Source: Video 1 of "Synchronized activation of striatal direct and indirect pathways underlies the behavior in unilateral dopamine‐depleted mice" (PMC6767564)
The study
The authors image calcium in many striatal neurons at once in corticostriatal brain slices from D1-eGFP or D2-eGFP mice. Some mice had dopamine neurons destroyed on one side with 6-hydroxydopamine; in separate experiments striatal neurons were driven with channelrhodopsin and blue light.

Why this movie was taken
It is an example of spontaneous calcium activity, without light stimulation, in a slice from a dopamine-depleted animal. Single greyscale panel, wide-field CCD camera, 10x objective, field about 800 x 600 µm. The indicator is probably Fluo-4, brighter when calcium rises; active cells are described as white spots. Recordings were typically 180 s at 250-500 ms per frame; the playback rate and any image processing are not stated, and there is no clock or scale bar. Unsure: the file is unlabelled and could instead be Video 2 (slice given four blue-light stimulations, red indicator RCaMP1h), in which case whole-field brightness changes could be light artefacts.

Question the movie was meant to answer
What calcium activity do cells in this slice show over time, in how many cells, and how is it distributed in space and time?

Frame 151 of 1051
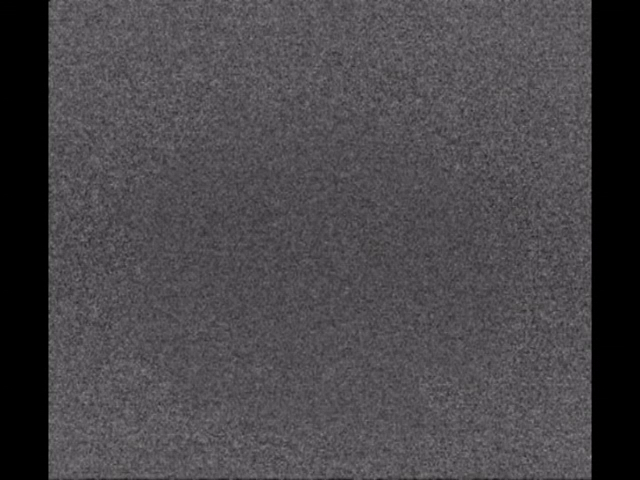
The tissue is a living slice of striatum, where about 95% of neurons are spiny projection neurons: D1-receptor cells of the direct pathway and D2-receptor cells of the indirect pathway, alongside interneurons and astrocytes. Inwardly rectifying potassium channels hold projection neurons at a very negative resting potential, so they stay quiet until many glutamate inputs arrive together or another current depolarizes them. Depolarization and spiking then open voltage-gated calcium channels, with NMDA receptors contributing, and the indicator brightens in the soma until pumps and exchangers clear the calcium.

The opening card names that indicator, RCaMP1h, and announces "Continuous optogenetic stimulation (X4)". This clip should therefore show blue light opening channelrhodopsin four times, letting cations depolarize the cells that express it. A red indicator suits the test, because RCaMP showed no photoswitching under blue light while R-GECO1 did (PMC3586699). The card does not say which cells express channelrhodopsin, or whether this slice is dopamine-depleted.

At this moment the neurons appear at rest: no soma stands out from camera noise. Resting cell bodies are not outlined either, probably because a starting image was subtracted, so silent cells cannot be counted and a cell that was already bright at the start would be hidden.

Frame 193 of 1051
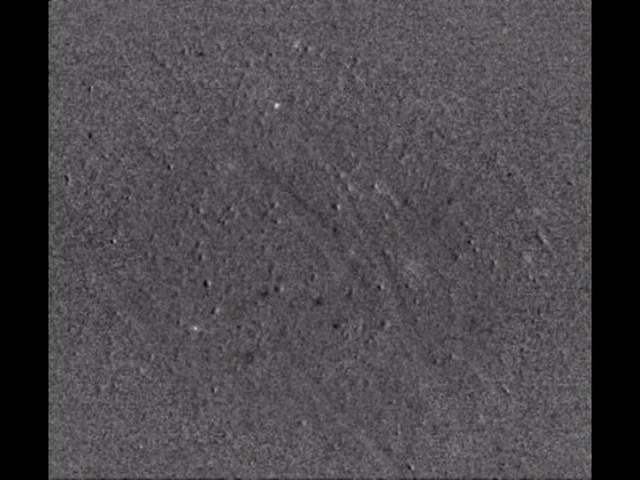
Two cells, a few hundred micrometres apart, raise their calcium on their own while most of the slice stays silent and before any stimulus response appears. Both begin to climb within a few frames of the start of imaging, stand out from noise by about frame 165, and level off by frames 185-190, the upper one higher. A single spike should give a brief transient, so a rise this slow and sustained probably reflects repeated firing, with calcium entry outpacing clearance. A slow astrocyte signal is also possible, since the card does not say which cells carry the indicator. Nothing here shows whether the cells are D1 or D2, and one episode cannot show whether their similar timing is shared input or chance.

Between frames 172 and 179 many cell bodies and oblique strands, probably myelinated axon bundles crossing the striatum, appear together as paired bright and dark edges. That is best explained by a slight shift of the slice against the subtracted image, not mass firing. The two active cells brightened before the shift, so it did not create their signals.

This stretch is the unstimulated baseline against which the light responses can be judged.

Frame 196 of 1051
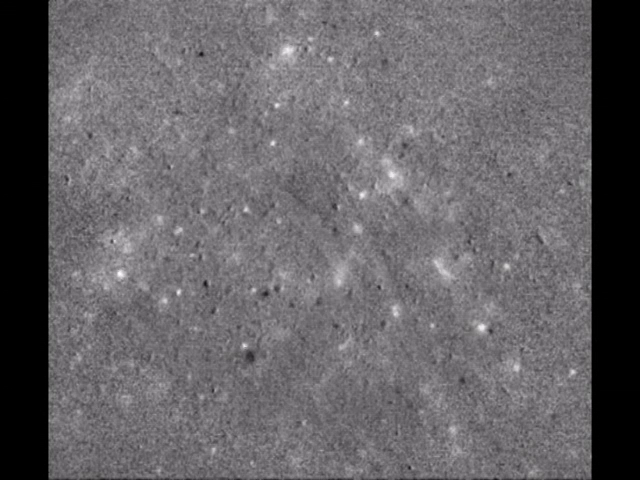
The first continuous light stimulation drives a large part of the slice: about sixty somata raise their calcium almost together, against at most one in an unstimulated stretch of similar length. Most are already up by frame 195 and stand out more clearly at 196, with no spreading front, which argues against a slow astrocyte wave. Blue light opening channelrhodopsin is the announced cause. Some cells may instead be recruited indirectly, if light drives glutamate axons; projection neurons contact one another mainly through inhibitory GABA synapses, so they probably did not ignite each other.

The whole field also brightens, nearly twice as much in the centre as at its margins. Calcium in dendrites, axons and cells out of focus would do that, and so would stray stimulus light, but light alone should not pick out discrete somata while neighbours stay dark. Some somata sit in diffuse halos that probably have the same mixed source.

Of the two cells active beforehand, the upper stays bright, while the lower loses nearly half its signal within a few frames. Inhibition from light-driven neurons could cut its firing, but the frames taken under the light may also have been left out, which would compress a slower fall. Cell type remains unknown.

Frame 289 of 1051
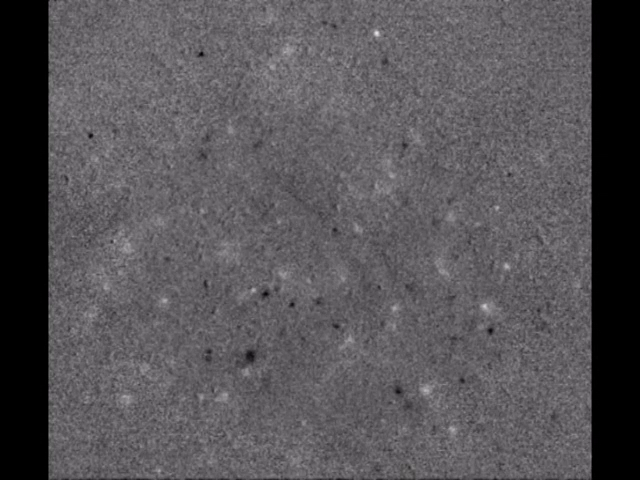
The light-driven cells are recovering, each on its own schedule, as expected once channelrhodopsin closes and pumps and exchangers overtake calcium entry. The bright left-flank cell falls steadily, keeping about two thirds of its signal at frame 227, a third at 258 and a seventh at 286. The strong right-hand cell holds its peak past 227 before dropping, so cells share an onset but differ in firing duration, calcium load or buffering. RCaMP1h itself releases calcium with a half-time of about 0.4 s (PMC3586699); unless playback is slowed, the indicator should not set so long a decline.

The whole field stays bright and fades gradually, with no step down when light would switch off. Lingering neuropil and out-of-focus calcium therefore explain it better than stray light.

Recruitment continues after the shared onset: a soma beside the strong right-hand cell climbs between frames 215 and 243 and outlasts it, while the isolated cell near the top, up since the stimulus, keeps rising until about 258. Late firing on release from inhibition could do this, and slow astrocyte calcium is possible. The upper cell that was active before the light returns to baseline by 258.

Compact dark spots deepen to below their starting level. These are probably cells that were bright in the subtracted image and have since lost calcium.

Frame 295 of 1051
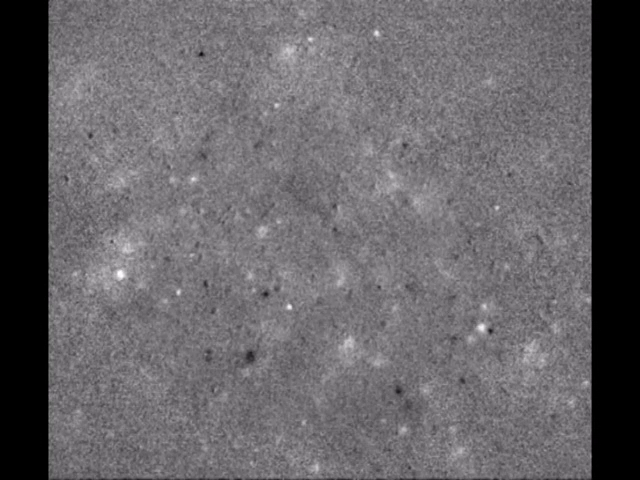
The second light stimulation drives a partly different set of cells. About thirty somata and hazy patches raise their calcium together between frames 291 and 293, then hold through 295. The strongest are the left-flank cell, one below centre, and the right-hand cell beside a dark spot. The left-flank cell and the right-hand cell also answered the first stimulus, and so did one cell near the top, so part of the responding group repeats. The upper cell that had fired on its own before any light is now driven too. Others respond only this time, which suggests that many cells sit near threshold and are recruited by chance or by changing inhibition.

Several cells still bright from the first stimulus lose most of their signal in the same step, including one low on the left and one near the centre, while the isolated upper cell stays active. Uniform light would not produce such opposite changes. Inhibition from driven projection neurons is one cause: elsewhere, light-driven D2 neurons evoked inhibitory currents in neighbours (PMC4195370). A gap in the video during illumination would look the same.

The below-centre cell switches on where the tissue had been slightly darker than its surroundings, which fits a cell that had fallen below its starting calcium.

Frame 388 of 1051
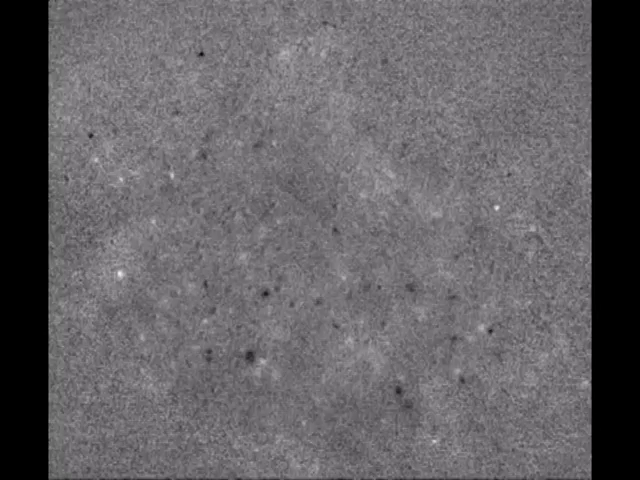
The cells driven by the second stimulus recover one by one, and the third stimulus is just arriving at frame 388. The left-flank soma loses its calcium steadily, to about a quarter by frame 373 and a fifth by 382, and then jumps up again with its halo between 387 and 389. The strong right-hand cell declines too, but its fall pauses between about 341 and 357 before resuming, so brief renewed firing can interrupt clearance.

Other cells keep their own timing. Several small left-flank somata rise between 311 and 373 while the driven group wanes, one of them only after 341, and a compact cell on the right has been brightening slowly and without interruption since the first stimulus. Such activity between stimuli probably comes from local inputs or release from inhibition; a steady climb could instead mean a damaged cell losing calcium control. The below-centre soma is gone by about 373 and slightly darker than its surroundings again.

Onsets near 194, 292 and 388 are about 97 frames apart, as timed light delivery would give. Because each new onset comes before the last response has fully cleared, the neuropil glow never quite returns to its starting level.

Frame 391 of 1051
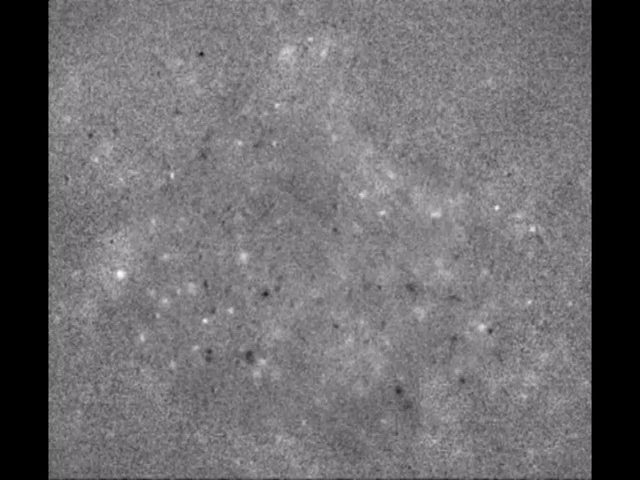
The third light stimulation now takes full effect. About forty somata raise their calcium between frames 387 and 391: a cluster below the left-flank cell, a row running toward the right, and a pair with hazy surroundings near the top. The left-flank cell is already well up in the middle of the step, ahead of many others, as expected if it receives more channelrhodopsin current or sits closer to threshold. Blended video frames limit how finely that lead can be read.

The left-flank cell, the right-hand cell beside the dark spot, and one of the top pair have now answered all three stimuli, so they form a reliable driven core. Most of the cluster and the row were not clear responders to the previous light, so the wider group changes from one stimulus to the next.

Recruitment remains selective: a soma above centre and one on the left flank lose calcium while their neighbours brighten, so stray light cannot explain the pattern. Inhibition from driven neurons or omitted frames could explain those losses. The whole field rises again, most in the centre, consistent with neuropil and out-of-focus cells being driven along with the somata.

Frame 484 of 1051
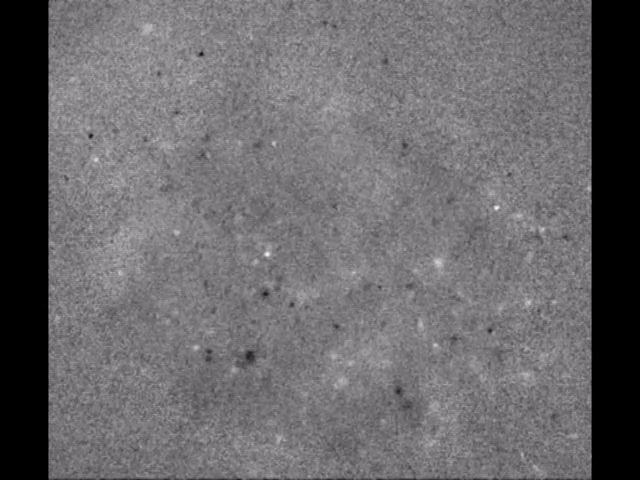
The third driven response gives way to slow, uneven recovery while a few cells keep rising. The left-flank soma falls to half by about frame 437 and is faint by 470; the row right of centre and the right-hand cell go quiet by about 453, and the neuropil glow thins only slightly. Meanwhile a right-centre soma with a halo, which switched on with the stimulus, climbs further and is near its highest at 470.

Other cells begin only after the shared onset. A hazy cell near the centre starts by about 407, peaks around 453 and has lost a quarter of that by 480. A compact soma up and to its left climbs gradually from about 420 to a peak near 480, and another on the right switches on between 407 and 422.

These delayed rises, spread over tens of frames, are unlike the step at stimulus onset. Some cells may fire from their own inputs or on release from inhibition once the driven group quiets. Slow astrocyte calcium, released by transmitter from the driven neurons, could explain the hazier ones. At the earlier spacing, the fourth and last announced stimulus is due about now.

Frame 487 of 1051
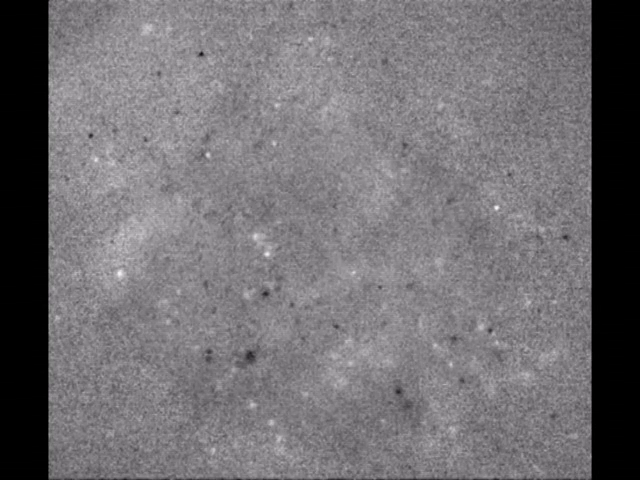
The fourth and last announced light stimulation arrives, about 97 frames after the third, and drives the smallest group so far: roughly fifteen clear rises. The left-flank soma regains calcium with its hazy surroundings and has now answered all four stimuli, but with only about half its earlier increase. A soma beside the compact central cell also appears, along with several low in the slice, and the right-hand cell and one near the top answer again. A smaller response after repeated stimulation could mean channelrhodopsin desensitization, weaker excitability, growing inhibition or indicator bleaching; the continuing neuropil glow makes loss of indicator alone less likely.

Within the same few frames, several cells that had risen late lose calcium: the haloed right-centre soma falls by half, the hazy central cell by more, while the compact central cell dips by about a quarter. The bright right-hand cell that has climbed throughout does not change. Earlier recoveries took tens of frames, so losses this abrupt probably mean that frames under the light were left out, that driven neurons inhibit these cells, or both.

The slice also shifts slightly at this step, leaving paired bright and dark edges along the fibre bundles, so the faintest new spots are doubtful.

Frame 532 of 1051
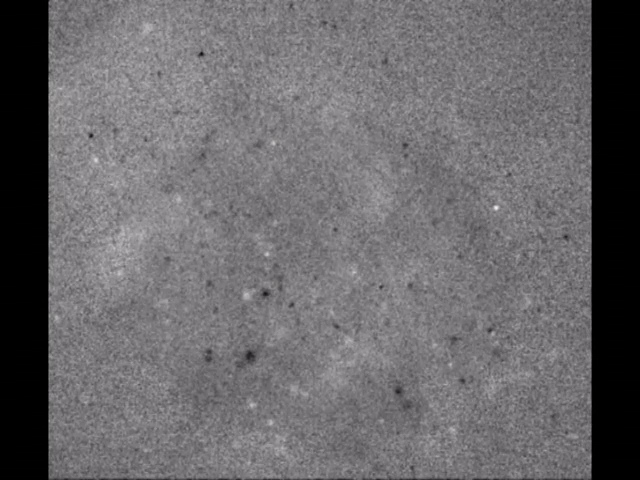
The driven cells are recovering from the fourth stimulus, with calcium clearance outpacing entry in most of them. The left-flank soma falls by more than half and is barely distinguishable by frame 532, and the right-hand cell and the soma beside the compact central cell decline with it. These losses again take tens of frames, unlike the abrupt falls at stimulus onset.

The haze around the left-flank cell scarcely fades while its soma does, so it is not just light scattered from that cell. Surrounding neuropil or deeper cells probably hold calcium longer.

Several cells run against the trend. A soma beside the dark spot just below the compact central cell strengthens until about 509 and stays up, and others low in the slice hold nearly all their signal, so some driven or late cells keep firing or clear calcium slowly. The compact right-hand cell barely changes, as it has after each stimulus while climbing for more than 300 frames. Firing tied to the light would not look like that; poor calcium control in a damaged cell, or a slow glial signal, is likelier. No fifth onset appears before the clip ends.

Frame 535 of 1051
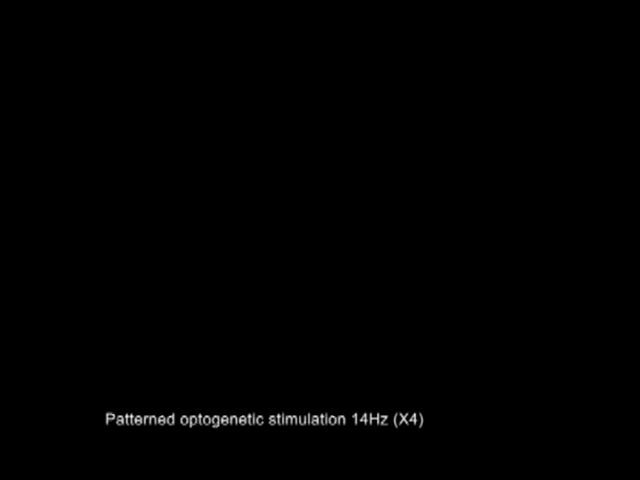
No cell activity can be read here: a title card replaces the slice, so the blackout is not a loss of calcium. Its text, "Patterned optogenetic stimulation 14Hz (X4)", opens the second half of a comparison. The first clip, headed continuous stimulation, showed four light-locked rises; the next should show four trains of pulses.

The biological question is how the same channelrhodopsin current, delivered in pulses, recruits the network. Continuous light can hold a neuron depolarized while the channel partly desensitizes; brief pulses let membrane and channel recover between openings. The paper's third video is described as using 6 ms pulses at 14 Hz; at that rate, pulses arrive about 71 ms apart and the channel would be illuminated for less than a tenth of the time. Calcium from successive spikes should sum in the soma, and slow camera sampling would show each train as one rise. Fourteen hertz also lies near the low end of the beta band, which is abnormally exaggerated in cortical-basal ganglia circuits in parkinsonism (PMC5637121).

Discrete somata outlasting the light, and the same cells returning at each train, would support real recruitment.

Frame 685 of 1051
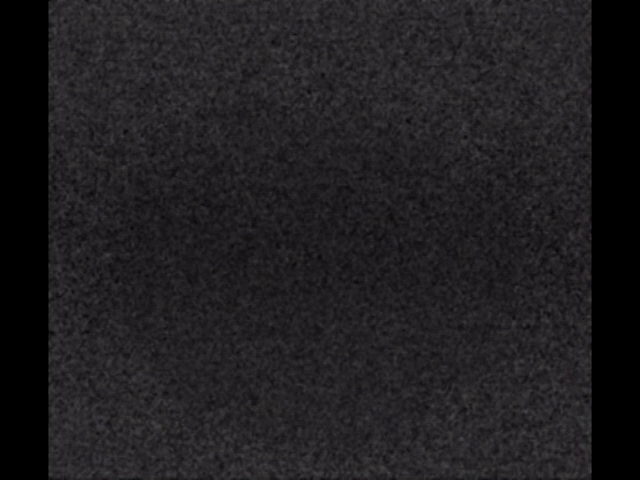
The neurons look quiet as imaging resumes after the title card: no soma, halo or dark spot stands out from camera noise, so no response to 14 Hz light can be read yet.

The bright right-hand cell, still high when the first clip ended, and its persistent dark spots are absent. Those cells probably did not all fall silent. More likely a new recording has begun with its own subtracted starting image, just as the first clip looked at frame 151, before its first stimulus. A cell with steadily raised calcium would then disappear into the baseline, and one still recovering would turn dark as it cleared. The two clips can therefore be compared for timing and for which cells respond, but less safely for absolute brightness.

The middle of the field is slightly darker than its margins, a smooth gradient better explained by uneven light than by neuropil calcium. Whether this is the same field, and whether the same cells are driven, should become clear when the first train arrives.

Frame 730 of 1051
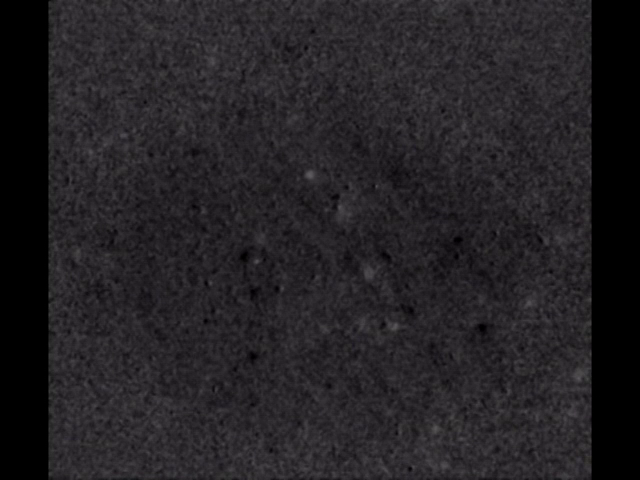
A few striatal cells raise their calcium on their own before the first light train, with no population-wide response. A soma on the lower right emerges first, at about frame 693, and has lost most of its signal by 723. A compact soma above the centre rises between 697 and 715 and stays bright. Two hazier cells below it follow, and a diffuse patch nearby strengthens from 715. Roughly ten weak signals remain at 730. These staggered, mostly ramp-like onsets resemble the two cells that rose before the first continuous stimulus and show that the slice is not silent without light. Repeated firing or slow astrocyte calcium could produce them.

Paired bright and dark edges around 700 suggest a slight slice shift, so the faintest signals are doubtful. The upper and hazy cells go on rising after the edges stop growing, which favours real calcium rises. The first lower-right signal lies right against a deepening dark spot, so part of it may be shift.

That dark spot occupies the place of the strong right-hand cell driven throughout the first clip. It is probably the same cell, still raised in the starting image and now clearing its calcium, which explains how an active cell can become a dark spot here.

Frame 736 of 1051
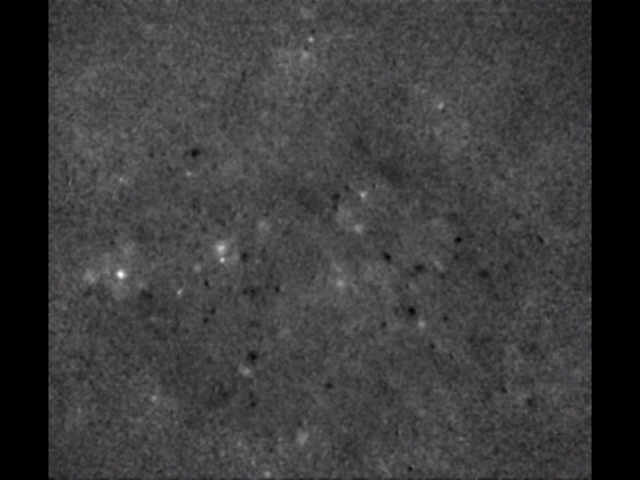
The first 14 Hz train drives about two dozen striatal cells together between frames 731 and 733. The strongest are the left-flank soma with a broad halo and a close pair to its right; others appear near the top, around the centre and low in the slice. The signals hold through 736, as summed calcium from a channelrhodopsin train would.

The left-flank cell, one cell near the top and the right-hand cell lie where cells answered every continuous stimulus, so this is the same field and the same reliable core responds to both light patterns. The right-hand cell shows it in an unexpected way: its dark spot fills in, because calcium rises from below the starting image. The close pair did not respond clearly to continuous light, so the patterns may recruit partly different cells.

The whole field brightens in the same step, most in the centre, from driven neuropil and out-of-focus cells, perhaps with some stimulus light. Every slowly rising cell of the baseline loses signal at once instead: the compact soma above the centre falls by more than half. Inhibition from driven neurons could do this, but such rapid clearance again fits frames left out during the light.

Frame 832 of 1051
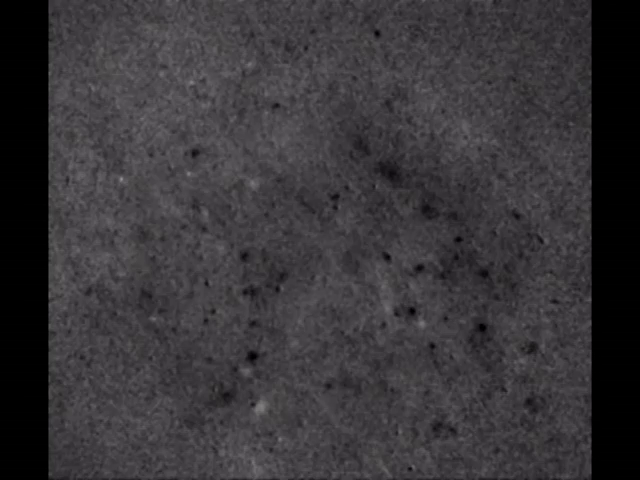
The neurons driven by the first 14 Hz train clear their calcium in a largely shared decline, as expected when the light ends and pumps and exchangers take over. The left-flank soma falls to about a quarter by frame 800 and is nearly lost by 832, at much the same pace as after continuous light, so the fall probably reflects the cell's own clearance and after-firing more than the light pattern. The smaller cell of the close pair is gone by 768, while its hazier partner lingers past 800. The upper central cells fade between 768 and 800, so firing duration, calcium load or buffering still differ between cells.

A few cells act independently: a small upper-left-of-centre soma and a low one both begin about 784, and the low one keeps strengthening until 832. These late rises again come while the driven group is quieting, which suits release from inhibition or slow astrocyte calcium.

Dark spots deepen. The one at the right-hand responder, filled in by the train, sinks again below its surroundings, as expected of a driven cell recovering. The whole-field glow drops only slightly, so neuropil or out-of-focus calcium outlasts the somata.

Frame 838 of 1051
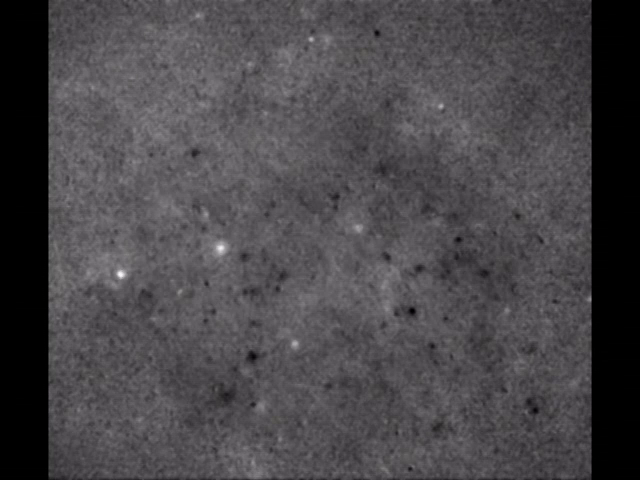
The second 14 Hz train drives a smaller group than the first, with about a dozen clear somata led by the left-flank cell and its strong neighbour to the right; weaker ones appear near the centre, low in the slice and as a pair at the top. They are partly up at 835 and nearly full by 837, with no spreading front.

The left-flank cell rises almost as far as before and its neighbour farther, although fewer cells join. The smaller response of the group is therefore not a uniform loss of indicator or light; some cells drop out while the core holds. Desensitizing channelrhodopsin or growing inhibition could silence those nearest threshold. The trains come about 103 frames apart.

Two cells that rose on their own before this train, one low and one upper-left of centre, dim in the same step, the upper one by about two thirds. The newly driven low soma is a different cell. Inhibition or omitted frames could cause those losses.

The field brightens, and broad dark patches and several dark spots on the right lighten, including the right-hand responder. Bleaching would not reverse, so returning somatic and neuropil calcium is likelier.

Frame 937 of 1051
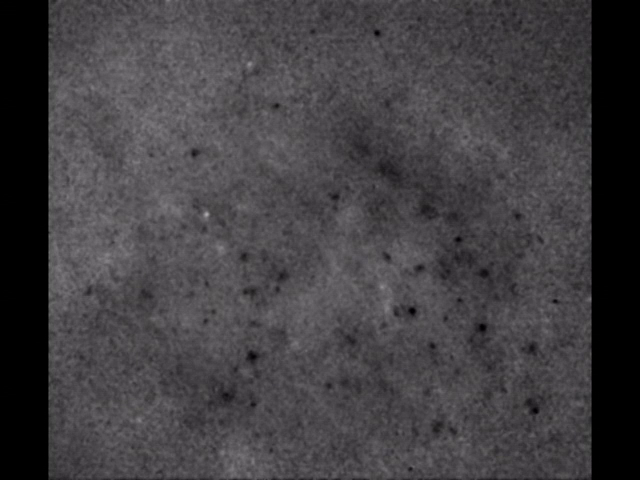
The neurons driven by the second train clear their calcium one by one, and no new onset comes before 937. The left-flank cell keeps most of its signal to 855, about a quarter at 904 and little at 921, while its strong neighbour declines more slowly and is barely visible by 937. The top pair recovers faster, one member within twenty frames. The low soma driven by this train persists beyond 904, so recovery does not simply follow peak brightness; cells differ in continued firing or calcium handling. The central soma strengthens slightly until 855 and is nearly gone by 921, outlasted by its haze, which suggests neuropil or deeper cells contribute.

One small soma above the strong neighbour does not share this recovery. It has climbed slowly since before the first train, stepped up at the second, and now levels off and stays bright, as did the compact right-hand cell during continuous light. Such a cell may be leaking calcium or tonically active rather than following the stimulus.

The right-hand dark spot deepens again, as that driven cell clears its calcium. The oblique dark patch deepens too, as neuropil calcium falls.

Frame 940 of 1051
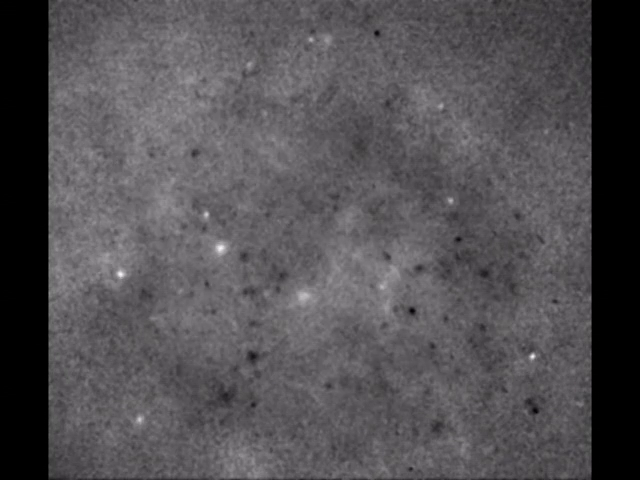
The third 14 Hz train drives about a dozen cells, on the expected 103-frame schedule. The left-flank cell, its strong neighbour and the pair near the top return, as expected if each train drives the same channelrhodopsin-expressing core. Most are partly up at 939 and stronger by 940.

Much of the rest of the group is new. The hazy soma left of centre, the bright low-left cell and a compact soma on the right barely responded to the second train, while the central and low somata driven then do not rise now: the low one loses most of its remaining calcium in the same step. A fixed core with a changing fringe suggests that many cells sit near threshold, so ongoing inhibition and chance decide who joins.

The small soma above the neighbour stays bright with hardly any step, so it still stands apart from the stimulus. The compact right-hand soma lights up close beside a dark spot that was already there, and the deeper spot at the right-hand responder fills in partly. The oblique dark patch lightens as the field brightens, fitting driven neuropil calcium with perhaps a little stimulus light.

